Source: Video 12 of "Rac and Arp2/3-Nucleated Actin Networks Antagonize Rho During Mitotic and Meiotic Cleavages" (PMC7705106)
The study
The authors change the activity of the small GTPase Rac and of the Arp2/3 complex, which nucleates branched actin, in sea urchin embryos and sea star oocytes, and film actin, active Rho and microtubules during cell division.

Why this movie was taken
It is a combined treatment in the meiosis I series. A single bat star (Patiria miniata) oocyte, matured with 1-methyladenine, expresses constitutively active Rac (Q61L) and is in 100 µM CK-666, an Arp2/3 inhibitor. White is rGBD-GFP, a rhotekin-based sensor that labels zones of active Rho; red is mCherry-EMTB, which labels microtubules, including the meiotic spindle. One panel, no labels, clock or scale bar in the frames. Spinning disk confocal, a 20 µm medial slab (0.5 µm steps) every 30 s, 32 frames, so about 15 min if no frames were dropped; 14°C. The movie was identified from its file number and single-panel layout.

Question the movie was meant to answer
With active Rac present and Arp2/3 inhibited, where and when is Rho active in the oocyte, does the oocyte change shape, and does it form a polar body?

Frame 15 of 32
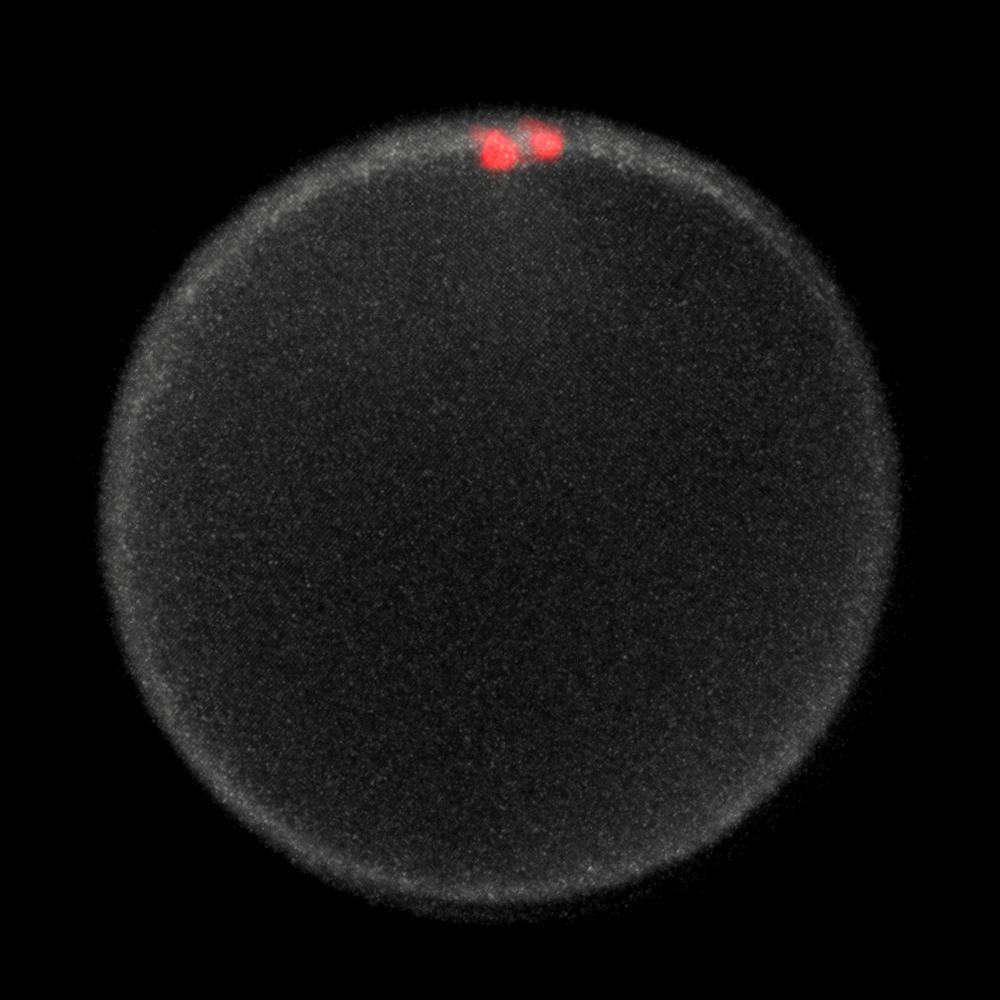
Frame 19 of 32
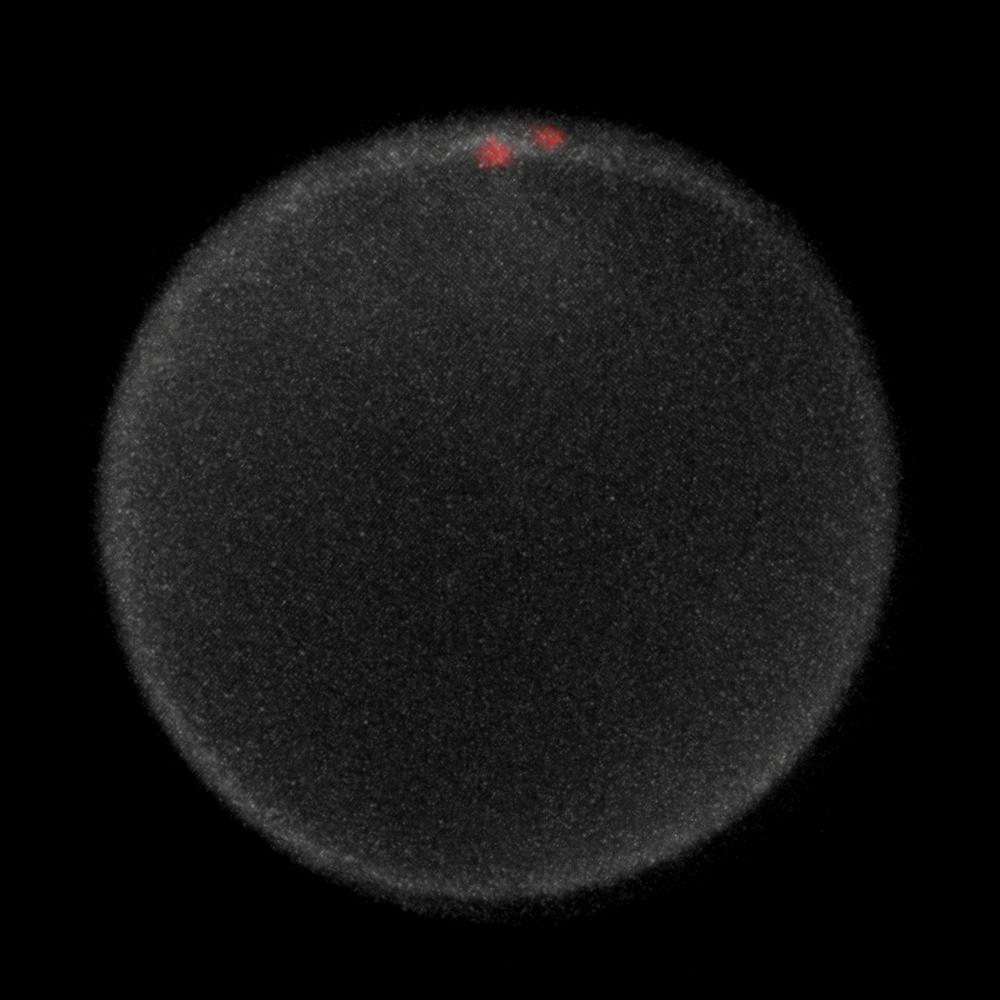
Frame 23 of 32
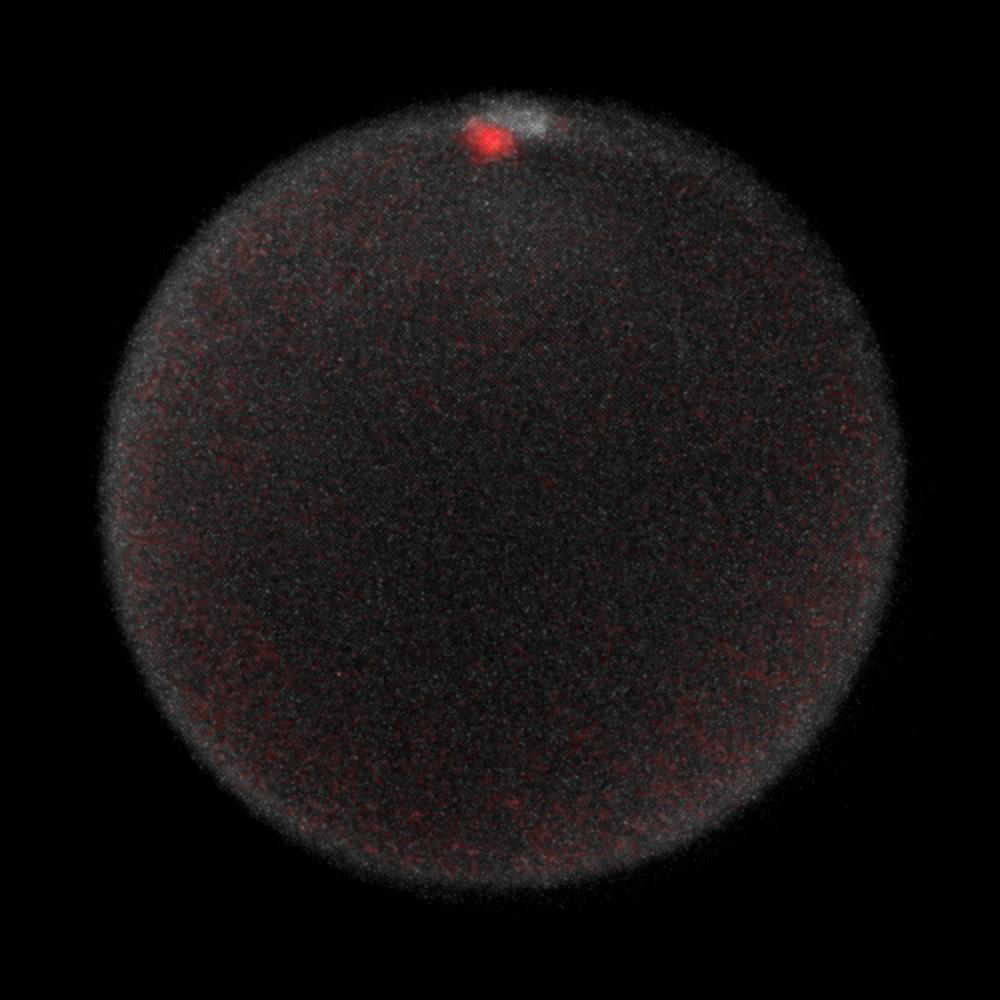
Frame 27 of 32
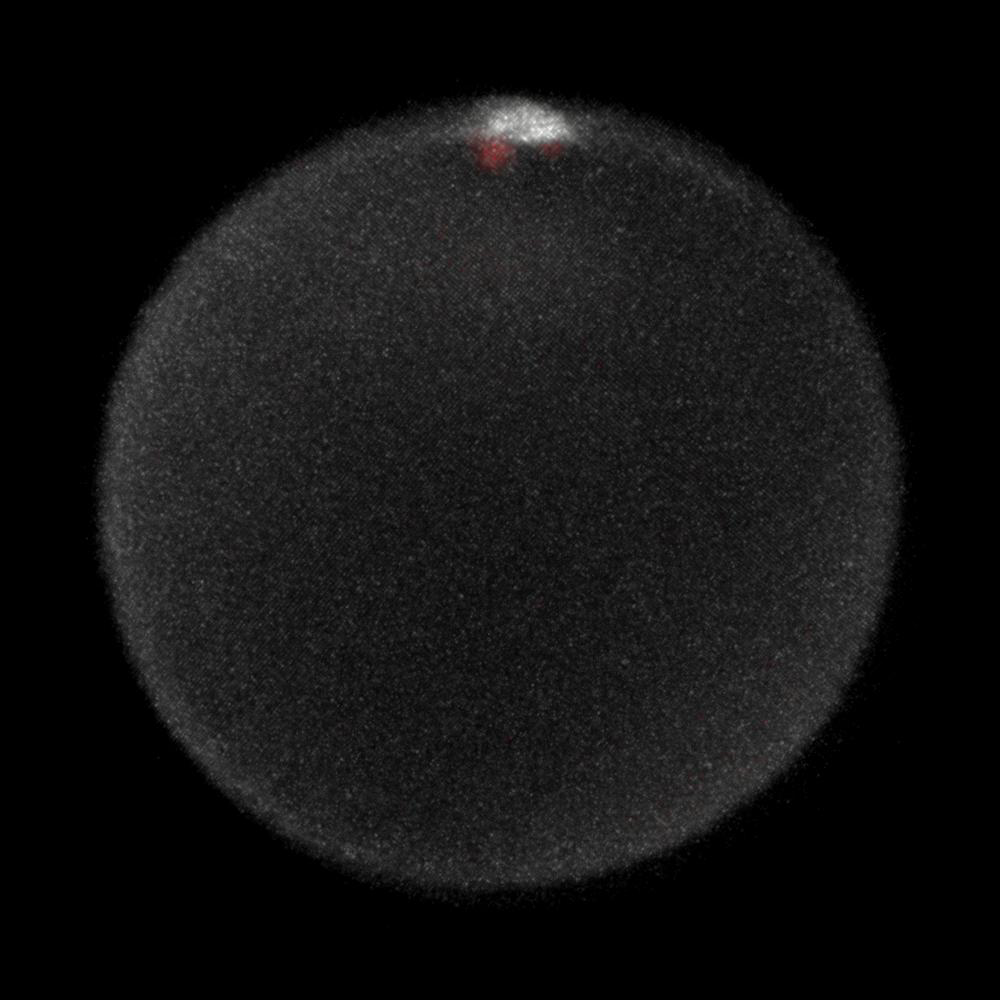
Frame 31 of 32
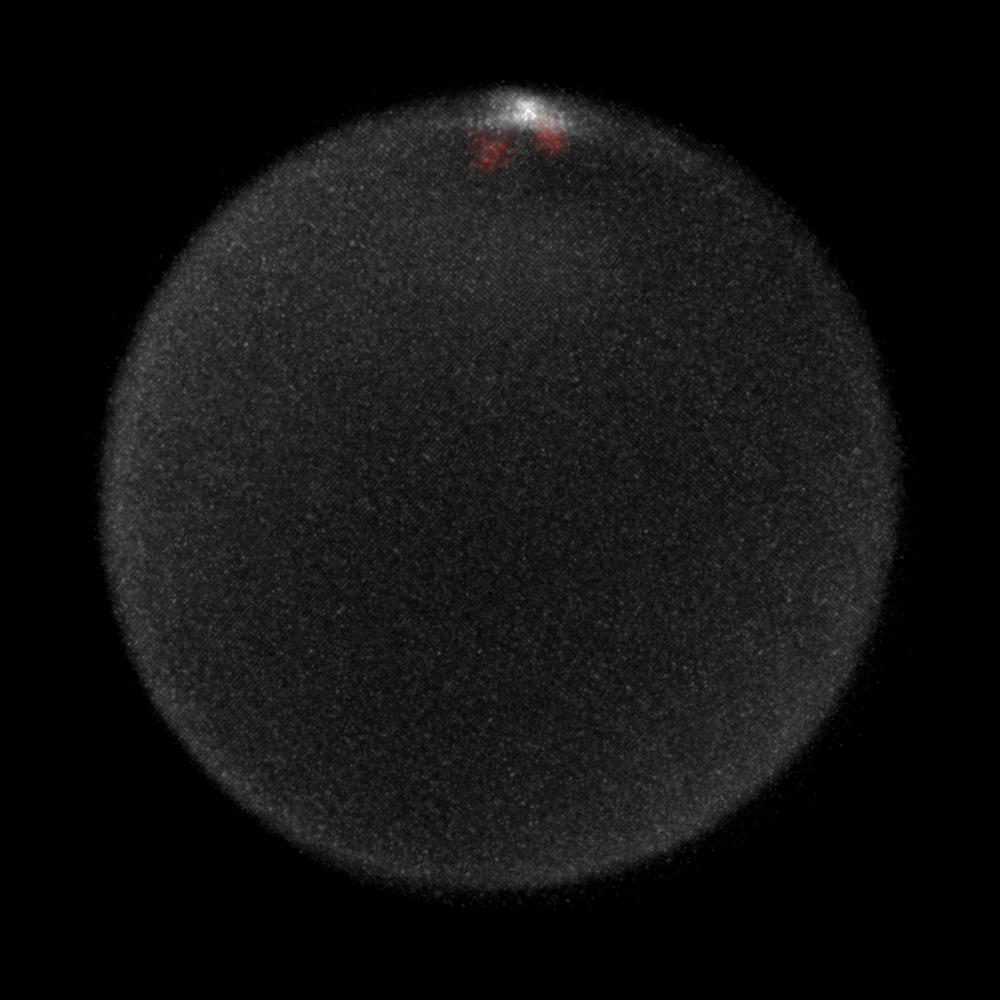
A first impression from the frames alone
Cortical Rho acts in two episodes: the wave ends, a lull follows, then a strong animal-pole zone ignites. Frames show: rGBD fades from the cortex by about frames 16-19 and stays weak through frame 22. A compact patch then brightens at the animal surface from frame 23 and becomes a lens by frames 25-27, while the rim does not brighten. Per my earlier notes, the polar ring in the untreated companion condenses directly as the wave fades. Inference: the wave and the polar zone may have separable triggers (global Cdk1 decline, then midzone Ect2 or local positive feedback). Losing Arp2/3 with Rac active may uncouple or delay the second. A weak spot persists between the lobes during the lull, so revival of an existing midzone focus is the main alternative.

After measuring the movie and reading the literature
Rho wave fades, then spindle-side patch brightens
In one sea star oocyte with active Rac and blocked Arp2/3, the whole-surface Rho wave faded, the surface over the spindle dimmed without going dark, and a bright Rho patch then rose there alone, about six minutes after the wave had peaked at that spot, with no polar body seen.

What cannot be shown comes first. This is one oocyte, with no second example of its treatment, no raw z-stack and no marker of the Rho activators. Whether the treatment causes what follows is untested.

In a sea star oocyte leaving meiosis I, a band of active Rho sweeps from the vegetal to the animal pole, where a ring pinches off the polar body. Here Rac is active and Arp2/3 blocked.

The reader's two episodes are real in 1 of 1 oocyte. Rho peaks in order at vegetal cortex (frames 6-7), equator (9), flanks (11) and pole (13), then fades. Polar signal falls from about 124 to 76, then from frame 23 rises to 158 at frame 26, while the rest of the cortex stays flat. The patch sits above and between the half-spindles.

The lull is less clean than described. Polar excess over the flanks is flat (27.7, SD 1.4, frames 15-22), but raw polar signal is still falling, a wider window gives a sloping excess, and the whole cortex is quiet for only 1-1.5 min. A faint patch persists throughout, so the second episode may be strengthening of an existing focus.

Gain, saturation and bleed-through do not explain it. Drift is a fair worry: microtubule signal dips and partly returns, and the oocyte shifts just before ignition. Yet frames 22 and 27 match in position, area and rim profile while their polar peaks are 83.5 and 190.5. Local tilt remains possible.

None of six comparison Rho oocytes repeats the sequence. Of four informative ones, wild-type Rac and untreated oocytes condense directly, but Q61L/F37A and DMSO oocytes each dip and partly rebound. Those two are imperfect measurements, but they argue against a treatment-specific event.

The best reading is that a global wave and a spindle-directed zone, normally overlapping, are seen apart. That they are separable is known: the source reports midzone Rho without a wave, and Bischof et al. report a normal wave in nocodazole. Positive feedback, midzone Ect2 and Cdk1 decline are inference here.

The paper prints both endpoints (Fig. 5C, 06:00 and 15:00) but plots the whole cortex only to 360 s. A Fig. 4B oocyte with an actin ring and a later polar patch is suggestive. My limited searches found no description of the trough.

Next step: extend polar Rho curves past 360 s, from unprojected stacks, in the seven oocytes per condition behind Fig. 5B, if those recordings run long enough. What is new is one measured time course of an expected kind.

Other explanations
1. Strengthening of a midzone focus that never went out. For: excess of about 28 and a faint patch in every trough frame. Against: level no higher than before the wave; brightest spot moves (x 518, 466, 521, then 541). About 0.5; a version of the best explanation, not its opposite.
2. The pole drifts or tilts out of and back into the slab. For: red falls from 600 to 33 (frames 12-22) and rises to 98 (frame 27); the oocyte shifts up 18 px over frames 18-23, ending at ignition and not reversing. Against: frames 22 and 27 match in height (cy 495, 494), area (514.5k, 514.2k) and equatorial rim profile, yet polar peaks are 83.5 and 190.5. Local tilt is not excluded; the raw z-stack is needed and unavailable. About 0.15.
3. Red bleed-through or display scaling. Against: red is near its minimum at ignition and flashes at frames 6 and 29 do not raise the white pole. Flash frame 23 is the first bright frame, but the rise continues in unflashed frames 24-26. About 0.02.
4. Membrane folding or a collapsed small protrusion concentrating the sensor. Against: none resolved; w/h 0.99-1.02. The paper reports shallow, reabsorbed protrusions in 2 of 10 docked CK-666 oocytes, and there is no membrane marker. About 0.1.
5. Ordinary variation. For: shallower dips in S11 and S13 DMSO. Cannot be tested with one oocyte; the main reason the treatment effect is rated low.

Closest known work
Nearest: PMC7705106 (source, opened in passages): midzone Rho foci in Q61L oocytes whose wave is suppressed, and this oocyte's endpoints in Fig. 5C. Left as new: the measured polar time course, two peaks with a trough, in one oocyte.
PMC5636809 (Bischof 2017, opened in passages): starfish wave switched on by release from Cdk1 inhibition and off by negative feedback, normal in nocodazole; protrusion independent of the wave. Same separability; no Rac or Arp2/3 change and no two-peak polar curve in what I read.
PMC9206115 (Michaud 2022, opened in passages): RGA-3/4 in meiotic furrows and behind Rho waves in Patiria miniata. Same species and type of sensor; Ect2-loaded waves, no such trough in what I read.
Abstracts only: PMC7571700, PMC10569601 (C. elegans, contractile ring within a wider contractile cortex); PMC4905281 (excitable Rho waves and furrow zone).

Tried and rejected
Tests the causal claim needs and could not get: a second oocyte of this treatment; a CK-666-only oocyte with the Rho sensor and a docked spindle; the raw z-stack; Ect2 or Cdk1 imaging; midzone removal. Rejected: bleed-through, gain, bleaching, saturation. Unlikely: global z-drift. Open: local tilt.
Results against the reading: S13 DMSO pole minus flank goes 37, 31, 12, 24, 26 (frames 9-13); bright cytoplasm makes it unreliable, but it is a dip in an untreated oocyte. S11 goes 82, 63, 75, 83, 85 (frames 18-22), clipped at the focus. Wider polar box: plateau slopes. S10 WT ends too soon to show a late second rise. S8 CK-666 actin shows one polar rise and decline, no second peak by frame 18. First script printed nothing.

